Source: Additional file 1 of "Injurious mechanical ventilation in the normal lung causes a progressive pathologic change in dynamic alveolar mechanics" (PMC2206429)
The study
The authors ventilate anaesthetised, open-chest adult male Sprague-Dawley rats with different pressure settings for 90 min and film alveoli at the lung surface, to test how ventilation affects the change in alveolar size and shape with each breath.

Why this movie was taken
It shows normal rat lung during tidal ventilation and is cited for the control group (control pressure 14 cmH2O above an end-expiratory pressure of 3 cmH2O, 20 breaths/min, inspiratory:expiratory ratio 1:2). The time point in the protocol is not given. It is a single colour-video view through an epi-illumination microscope, with no dye or fluorescent marker. A coverslip ring with gentle suction (≤5 cmH2O) holds the lung surface in place. The rounded, sphere-like objects are individual alveoli. Depth of field is about 70 µm. Fields were 1.22 × 10^6 µm² and filmed through five breaths; whether this clip is a whole, uncropped field is unsure. No clock or scale bar is printed, and playback speed is not stated.

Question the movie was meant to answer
How much, if at all, do the size and shape of alveoli in normal lung change during each breath?

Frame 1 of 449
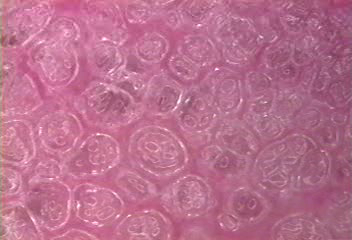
These are subpleural alveoli, the lung's terminal air sacs, seen through the thin visceral pleura of a living rat. Contrast comes mainly from light reflecting and refracting where air meets moist tissue, so each bright rim approximates an alveolar outline. Their walls, too thin to resolve here, are known to carry flat type I cells for gas exchange, surfactant-secreting type II cells, dense capillaries, and elastin and collagen. With the chest open, airway pressure sets most of the distending force. Elastic recoil and surface tension oppose it, while surfactant and the 3 cmH2O end-expiratory pressure help keep alveoli from collapsing.

The experiment asks whether normal alveoli take up each breath by swelling and changing shape, or stay nearly constant while volume goes elsewhere, for example into alveolar ducts or by opening closed alveoli.

Many alveoli are open and air-filled now, with smooth, rounded rims and a wide range of sizes; some neighbours flatten where they lie close together. The loops inside many rims may be deeper walls or internal reflections. The tissue between them could hold vessels, septa, or airless or out-of-focus alveoli. One frame cannot give the breath phase, so these outlines serve as the reference.

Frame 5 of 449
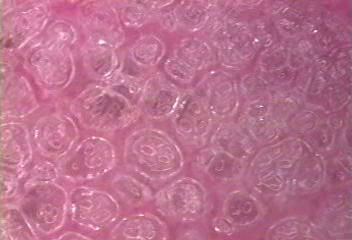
The sheet of alveoli slides as one piece under the pleura, and a few alveoli enlarge slightly as they go. The alveoli barely move at first, then shift together in one direction. Small and large alveoli travel by about the same amount and keep their neighbours. The large central alveolus gains about 2% in area and the one below it about 5%, while the very large alveolus beside the central one and several others hold their outlines to within about 1%.

The shared shift suggests that deeper lung is carrying the surface tissue along, probably through airway pressure or the heartbeat, despite the gentle suction. The uneven enlargement could be a little inflation of some alveoli, or a change in the depth or angle at which their curved walls are seen. The loops inside some rims change shape and brightness, which fits a change in depth or viewing angle better than wall remodelling. No alveolus visibly opens or collapses. This short stretch covers only part of a breath, so it cannot yet show how much normal alveoli change.

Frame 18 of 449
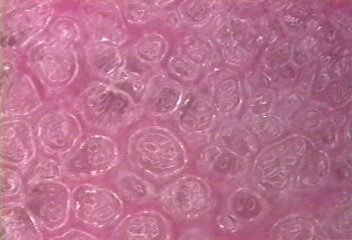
The lung surface finishes its slide, pauses, then reverses and carries the alveoli back together. The alveoli drift slightly farther in the first direction and hold until about frame 13, then return over the last few frames. Neighbours travel together, and no alveolus clearly opens or closes.

Some outlines follow the motion. The central alveolus is largest during the pause, about 2% larger in area than at frame 5, and shrinks again by about 3% as the surface returns; the alveolus below it does the same more strongly. The very large alveolus stays within about 1%. The alveolus on the other side of the central one behaves differently, losing about 4–6% of its area as the motion reverses.

A slide, a hold and a return with matching swelling and shrinkage suggest airway pressure rising and then falling, so the slide is probably inspiration and the return expiration. Tilt or depth changes could mimic part of the size change, because the inner loops regroup at the same time. If the whole clip spans the five filmed breaths, this is only about a seventh of one breath.

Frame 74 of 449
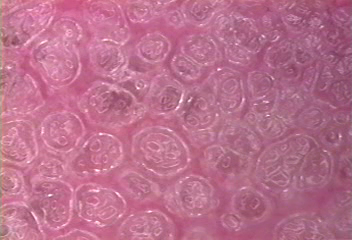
The surface alveoli settle back and nearly come to rest. They creep farther in the return direction, mostly early in the interval, as expected when tissue relaxes elastically after a pressure change, probably during expiration.

Small changes in outline fade with the creep. The central alveolus loses about 4% of its area, mostly by about frame 35, although its width changes by only about 1%, and the alveolus below it loses a similar amount. The alveolus on the other side of the central one slowly regains about 4%. The very large alveolus holds to within about 1%. Slow recoil of the walls or slow tilting of the surface could produce these changes.

Several outlines farther from the central alveolus become clearer. Their rims sharpen in place without pushing neighbours apart, so a slight rise into focus is more likely than opening of collapsed alveoli.

If the clip covers five breaths, the frames so far span about four-fifths of one and probably include parts of both inspiration and expiration. The alveoli stay open throughout and change size only by a few percent, and not all in the same way.

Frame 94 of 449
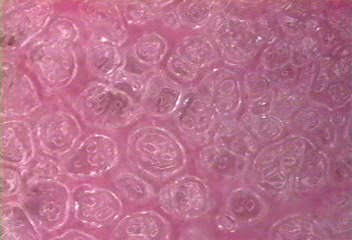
The lung surface rests, then starts a new movement, probably the onset of the next inspiration. The alveoli hold position until about frame 87, then slide together over the last several frames. If the clip covers five breaths, each lasts about 90 frames, so this restart falls roughly one breath after the shift at the start of the movie. A long rest followed by a brisk start fits an end-expiratory pause giving way to rising airway pressure, though no pressure trace confirms it. The repeat also favours ventilation over the heartbeat, which is much faster in rats.

Some alveoli enlarge as they move. The central one keeps its width to within about 1% but grows along its shorter axis, gaining about 4% in area; the one below it gains about 5%. The very large alveolus stays within about 1%. Loops inside several alveoli regroup at the onset, and a bright glint in one lower alveolus goes out with the first faint motion, so the surface probably also tilts or shifts in depth.

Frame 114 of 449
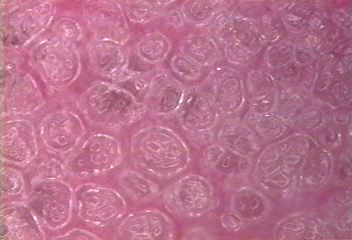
The lung surface completes its slide, pauses, then returns almost to where it rested before. The alveoli reach full displacement by about frame 97, hold until about 103, and move most of the way back by 111. The outward and return strokes are about equal, roughly one-sixth of the central alveolus's width. A slide, hold and return fit one rise and fall of airway pressure, so the return is probably expiration.

Some alveoli swell and shrink in step. The central alveolus is about 6% larger in area during the hold than at rest and is down to about 2% by frame 114; the one below it peaks at about 7–8%, and two small ones at about 4–5%. The very large alveolus and several others stay within about 2%. The neighbour on the other side of the central one shrinks by about 4% at the reversal instead. These differences suggest uneven inflation, a tilt that changes how curved walls are seen, or both.

Fainter alveoli far from the largest rims sharpen in place on the return, including a close pair whose shared border becomes distinct. A return into focus explains this better than recruitment. No alveolus clearly opens or collapses.

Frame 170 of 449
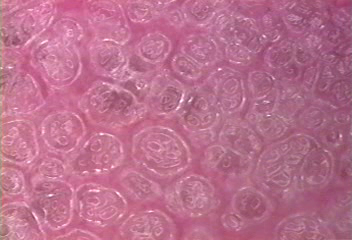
The alveoli settle after the brisk reversal: the surface creeps only slightly farther the same way, and the last of the central alveolus's swelling, about 2% in area, disappears. The very large alveolus stays within about 1%. The neighbour on the other side of the central one slowly regains the 3–4% it lost at the reversal.

A quick move followed by a slow creep repeats frames 18–74, which favours a recurring ventilation-driven pull over random drift. The creep could be viscoelastic relaxation of lung tissue, probably in the later part of expiration, though breath phase is not recorded. The slow regrowth of one alveolus while another finishes shrinking suggests that the surface also tilts slowly, or that air shifts slightly between neighbours.

Rims and inner lines sharpen in several places. A small alveolus left of the central one gains a clearer outline without displacing its neighbours, and a glint brightens inside the larger one below it from about frame 130. A small change in depth or tilt probably explains both; the small alveolus was already faintly visible, so this does not show recruitment.

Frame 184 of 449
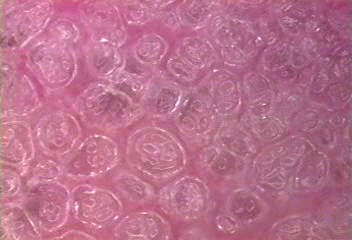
The lung surface rests again, then starts another joint slide, which strengthens the case that ventilation sets this rhythm. The alveoli hold almost still until about frame 177, then move together through frame 184. The similar restart began near frame 87, so the two are 90 frames apart, one breath if the clip covers five. This makes random drift unlikely and suggests that each slide marks a set point in the ventilator cycle, probably inspiration's onset.

The central alveolus again enlarges as it moves, by about 4% in area, and the one below it by a similar amount, just as at the previous onset. A repeat of the same size at the same moment is unlikely to be measurement error, though a repeated tilt could contribute. The very large alveolus stays within about 1%. Neighbours largely keep their spacing, and none clearly opens or collapses. The glint inside the larger alveolus below the small one goes out at about frame 177, together with the first faint motion, so it is probably a sensitive sign of the surface starting to tilt or change depth.

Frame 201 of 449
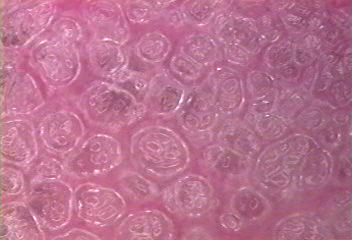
The lung surface repeats the slide, hold and return of frames 94–114, so that motion now looks locked to the ventilator. The alveoli drift farther in the direction of the latest slide, hold until about frame 194, then reverse together and pass their frame 184 position by frame 201. The earlier reversal began near frame 104, again 90 frames before.

The swelling reverses with the motion too. The central alveolus peaks at about 6–7% above its resting area during the hold and falls to about 2–3% by frame 201; the one below it peaks near 9%. The very large alveolus stays within about 1%, and the neighbour on the other side of the central one again shrinks as the surface returns. This makes the slide and hold most likely inspiration, and the return with its slowing creep passive recoil. From onset to reversal takes about 16 frames, shorter than a third of a breath, so the match to the ventilator's timing is imperfect.

The close pair's shared border sharpens again during the return, suggesting a depth or tilt change each breath rather than recruitment.

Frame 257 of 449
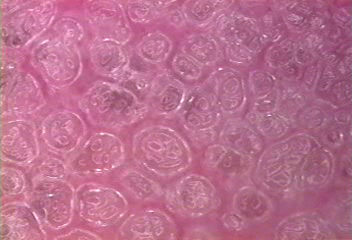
The lung surface again settles through a slow, joint creep, and the alveoli come nearly to rest before the next expected slide. Most of the small further shift, in the direction of the return, is over by about frame 229, followed by near-stillness to frame 257. Repeating frames 114–170, this fits tissue relaxing once the main pressure change is over, probably late in expiration, though breath phase remains unconfirmed.

The central alveolus loses its remaining 2–3% of area while the very large one holds to within about 1%. The alveolus on the other side of the central one again regains about 4–5% in area and about 3% in width. This slow regrowth has now followed each reversal, so it is a repeatable change in outline, although a slow tilt could produce it without added volume.

The glint in the lower alveolus returns by about frame 220 and the dividing line inside the very large one sharpens, supporting a depth or tilt change that recurs each breath. No alveolus clearly opens or collapses.

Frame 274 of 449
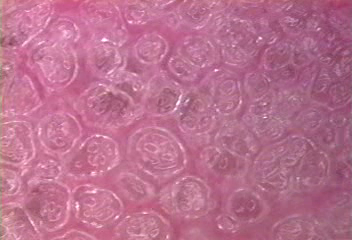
The lung surface begins another slide, so these alveoli almost certainly move in step with the ventilator. They rest until about frame 267, then shift together in the same direction as before. Onsets near frames 87, 177 and 267 are 90 frames apart, far too regular for drift and consistent with one breath if the clip covers five.

The glint in the lower alveolus goes out at about frame 267, together with the first faint motion, as in the last breath. Inner loops regroup, and the close pair's shared border blurs as movement builds. The surface therefore probably tilts or changes depth as airway pressure rises.

The central alveolus gains about 4% in area and the one below it about 5%, as at the earlier onsets. The very large alveolus and several other clear-rimmed ones stay within about 1%. Neighbours as a group do not spread apart, and none clearly opens or collapses, so the onset brings displacement plus a small swelling of some outlines. Some of that swelling may be a change of viewing depth.

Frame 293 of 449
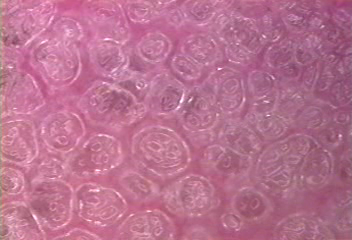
The lung surface completes another slide, hold and return, strengthening the case that ventilation drives both strokes. The alveoli move farther with the slide, hold until about frame 283, then reverse and pass their frame 274 position. Earlier reversals began near frames 104 and 194, again 90 frames apart.

The motion from onset to now takes about a quarter of a cycle, if the clip covers five breaths. The central alveolus is again largest during the hold, about 6% above its resting area, and has lost most of that by frame 293. Swelling that rises and falls once favours inspiration followed by recoil over both strokes falling within one inspiration, though no pressure trace decides it.

The very large alveolus and several neighbours stay within about 2%. The neighbour on the other side of the central one shrinks by about 5% across the return. The close pair's shared border and several small alveoli beyond it sharpen again without pushing neighbours apart, as in earlier returns, favouring refocusing over recruitment.

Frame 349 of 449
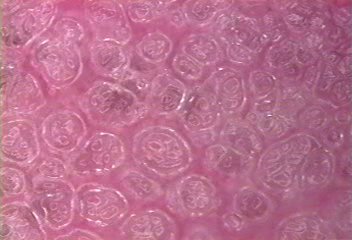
The lung surface settles again: the alveoli creep slightly farther along the return direction, mostly by about frame 312, then stay nearly still. This matches frames 201–257 and fits tissue relaxing at a steady airway pressure, probably late expiration. If the rhythm holds, the next slide should begin near frame 357.

The central alveolus gives up its last 2% of extra area and the very large one stays within about 1%. The alveolus on the other side of the central one regains about 5% in area and about 2% in width, slightly narrowing the gap to the central one. It has done this after each return, so the change is real in outline and reversible; widening and tilt remain hard to separate.

The glint in the lower alveolus returns by about frame 316, a little later after the slide's onset than in the last breath. Several outlines beyond the centre sharpen while a tiny alveolus nearer the very large one blurs, favouring tilt over a uniform depth change. No alveolus clearly opens or collapses.

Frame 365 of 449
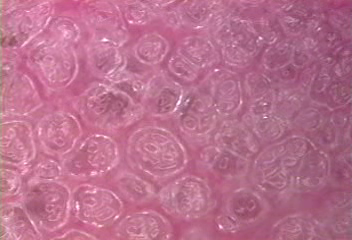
The ventilator probably starts another breath: the alveoli rest until about frame 357, move faintly, then slide together in the usual direction by frame 365. Onsets near frames 87, 177, 267 and 357 lie 90 frames apart. This tells us the rhythm is reliable, and the growth in some outlines with each slide suggests that it marks inflation.

The central alveolus gains about 5% in area, including about 1–2% in width, and the one below it enlarges by a similar amount. The very large alveolus stays within about 1%. The neighbour on the other side of the central one changes little.

The glint in the lower alveolus dims at about frame 357 and is gone by 360, as the first faint motion appears, so tissue tilts or changes depth as the slide begins. By frame 365 the dividing line inside the very large alveolus fades as the tiny alveolus near it regains a bright edge, reversing their change during settling; such opposite changes favour a reversible tilt. No alveolus clearly opens or collapses.

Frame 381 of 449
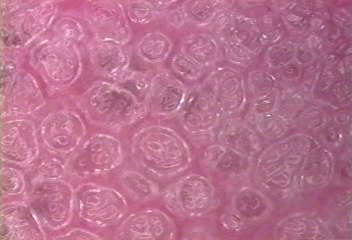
The lung surface completes another ventilator-locked slide, hold and return. The alveoli reach full displacement by about frame 368, hold to about 373, then move back, half of the way by 376, and pass their frame 365 position by 381. This reversal comes 90 frames after the one before, so the out-and-back motion is a stable part of each breath.

Swelling follows it again: the central alveolus peaks about 6% above its resting area during the hold and is near 2% by frame 381. The very large alveolus and several clear-rimmed neighbours stay within about 2%. The neighbour on the other side of the central one loses about 5% as the surface returns. The slide is therefore most likely inspiration and the return expiration, although pressure was not recorded.

As the motion reverses, small alveoli beyond the very large one sharpen while the small alveolus left of the central one blurs, which fits tilt better than recruitment. The alveolus below the central one peaks at about 7–9% above rest and then shows a tighter ring; because its fainter outer edge fades at the same time, both a change in the depth in focus and true shrinkage may contribute.

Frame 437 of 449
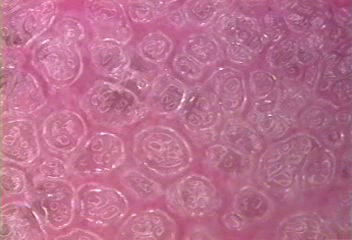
The lung surface settles again: the alveoli creep slightly farther along the return direction, mostly by about frame 409, then stay nearly still. The glint in the lower alveolus returns gradually around frame 403, while the dividing line in the very large alveolus and several rims sharpen without displacing neighbours. This repeat fits tissue relaxation with slight refocusing or tilt.

The central alveolus loses its remaining 2–3% of extra area and the very large one stays within about 1%. The neighbour on the other side of the central one again regains about 5% in area, with about 2% in width; widening and tilt remain inseparable.

The 90-frame cycle fits five breaths, and at 30 frames per second would match the stated 20 breaths per minute in real time. Over these cycles no alveolus clearly opens or collapses. Some outlines swell by several percent with each slide, but others hardly change, so most of the breath's volume probably goes somewhere this flat view does not show, such as ducts, deeper lung or growth in depth. Suction could also limit expansion: in earlier work from this group, alveolar size changed by 1.1% per breath with suction and 8.3% without [PMC2556747].

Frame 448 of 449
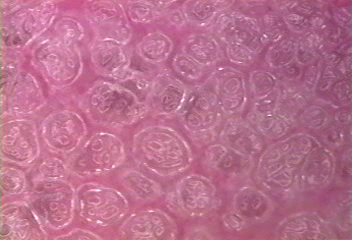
The alveoli rest at the end of another breath, and the next slide is probably just beginning. The rims stay in place through about frame 445, then the surface and some outlines show the first faint change: the central alveolus gains about 1% in area by frame 448. The glint in the lower alveolus holds until about frame 445, then fades by 448, while inner loops regroup in several alveoli and some distant outlines sharpen. The same fading marked the start of the last four slides, and the 90-frame rhythm puts this onset near frame 447. Rising pressure probably tilts the surface or changes its depth as the sideways pull begins, though breath phase was never recorded.

Across almost five cycles, every alveolus followed returns to a similar resting outline, with no clear opening or collapse. Four of nine clear-rimmed alveoli repeatedly grow by about 4–8% in area during each slide, while most others stay within about 2%. This supports stable normal alveoli with small, uneven size changes. It does not show where the breath's volume goes, and changes in depth, or expansion limited by suction, remain possible.

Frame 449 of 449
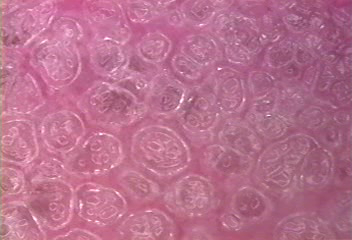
The lung surface clearly begins its next slide in this last frame: the alveoli shift sideways together by a small step, about 90 frames after the previous onset. The glint in the lower alveolus had faded just beforehand with the first faint motion, as at earlier onsets, so tilt or a depth change accompanies the start of the sideways pull.

The central alveolus, the very large one and their neighbours move by similar amounts. The central one grows by a further 1–2% in area with no measurable change in width, as it did early in previous slides; the very large one does not change. Inner loops regroup in several alveoli, and the rim of the small alveolus left of the central one breaks up, probably through refocusing. One frame cannot show whether the slide continues or whether inspiration drives it. It adds another sign that the whole surface is displaced with only slight, uneven enlargement of single alveoli, leaving the case for largely stable normal alveoli unchanged.

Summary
Subpleural alveoli are air sacs whose size reflects a balance: airway pressure distends them, while elastic recoil and surface tension oppose it. Surfactant and end-expiratory pressure are known to keep them open. Here the lung surface repeated one motion, almost certainly in step with the ventilator. Alveoli rested, slid together, held for several frames (about 8–13, 97–103, 188–194, 276–283 and 368–373), slid back by the same distance, then crept to near-stillness. The movie opens during one such slide and ends as another begins. The 90-frame cycle fits five breaths, and at 30 frames per second would match 20 breaths per minute. Neighbours travelled together, so deeper lung was probably pulling the surface along. Some outlines swelled during the slide and shrank on the return, so the slide is probably inspiration and the return expiration; in this study's injured-lung movie, alveoli also open for a similarly short stretch. Rims sharpened and blurred reversibly, but no alveolus clearly opened or collapsed. Pressure was not recorded, so phase is inferred.

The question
Alveoli in this normal lung change slightly and unevenly with each breath, without opening or collapsing. The hold (frames 99–103, 279–283) against rest (60–83, 240–263) shows this best. Of nine clear-rimmed alveoli, the central one is about 6% larger in area during the hold, the one below it about 8%, and two small ones about 4–5%, in every breath. The very large alveolus and three others stay within about 2%. The neighbour on the other side of the central one differs little during the hold, but drops about 4–5% as the surface returns and regrows slowly. Resting outlines agree to within about 1%, so these changes are repeatable. Roundness changes slightly too: the central alveolus grows mainly along its shorter axis. The field as a whole does not expand measurably (within about 0.2%), so part of the apparent swelling may be tilt or depth rather than volume. Suction could limit expansion: earlier work from this group found a 1.1% size change per breath with suction and 8.3% without [PMC2556747]. Where the rest of the breath goes is not visible.

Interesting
1. Alveoli in one small field differ: some swell in step with the slide, most others hold, and one shrinks on the return. Neighbours may differ in stiffness or in their air supply, or a tilting surface may cut curved walls at different depths. I am confident of the pattern but not its cause. Optical coherence tomography through the breath, with synchronised airway pressure, would measure volume directly.

2. A glint inside one alveolus goes out with the first faint motion of each breath and returns only some 40 frames later, long after the slide has reversed. The neighbour of the central alveolus recovers its area over a similar time. Slow viscoelastic settling or a slowly reversing tilt could explain both. The timing recurs, so I am fairly confident of it; the mechanism is a guess. Surface-height tracking at different respiratory rates would test it.

3. Many rounded alveoli are separated by broad tissue, whereas well-inflated subpleural alveoli often pack closely with thin walls. The gaps could be out-of-focus airspace, vessels, airless or fluid-filled alveoli, or local compression by the coverslip. The spacing is clear, its meaning uncertain. Confocal imaging with a capillary label, varied suction and histology fixed at known pressure would test it.

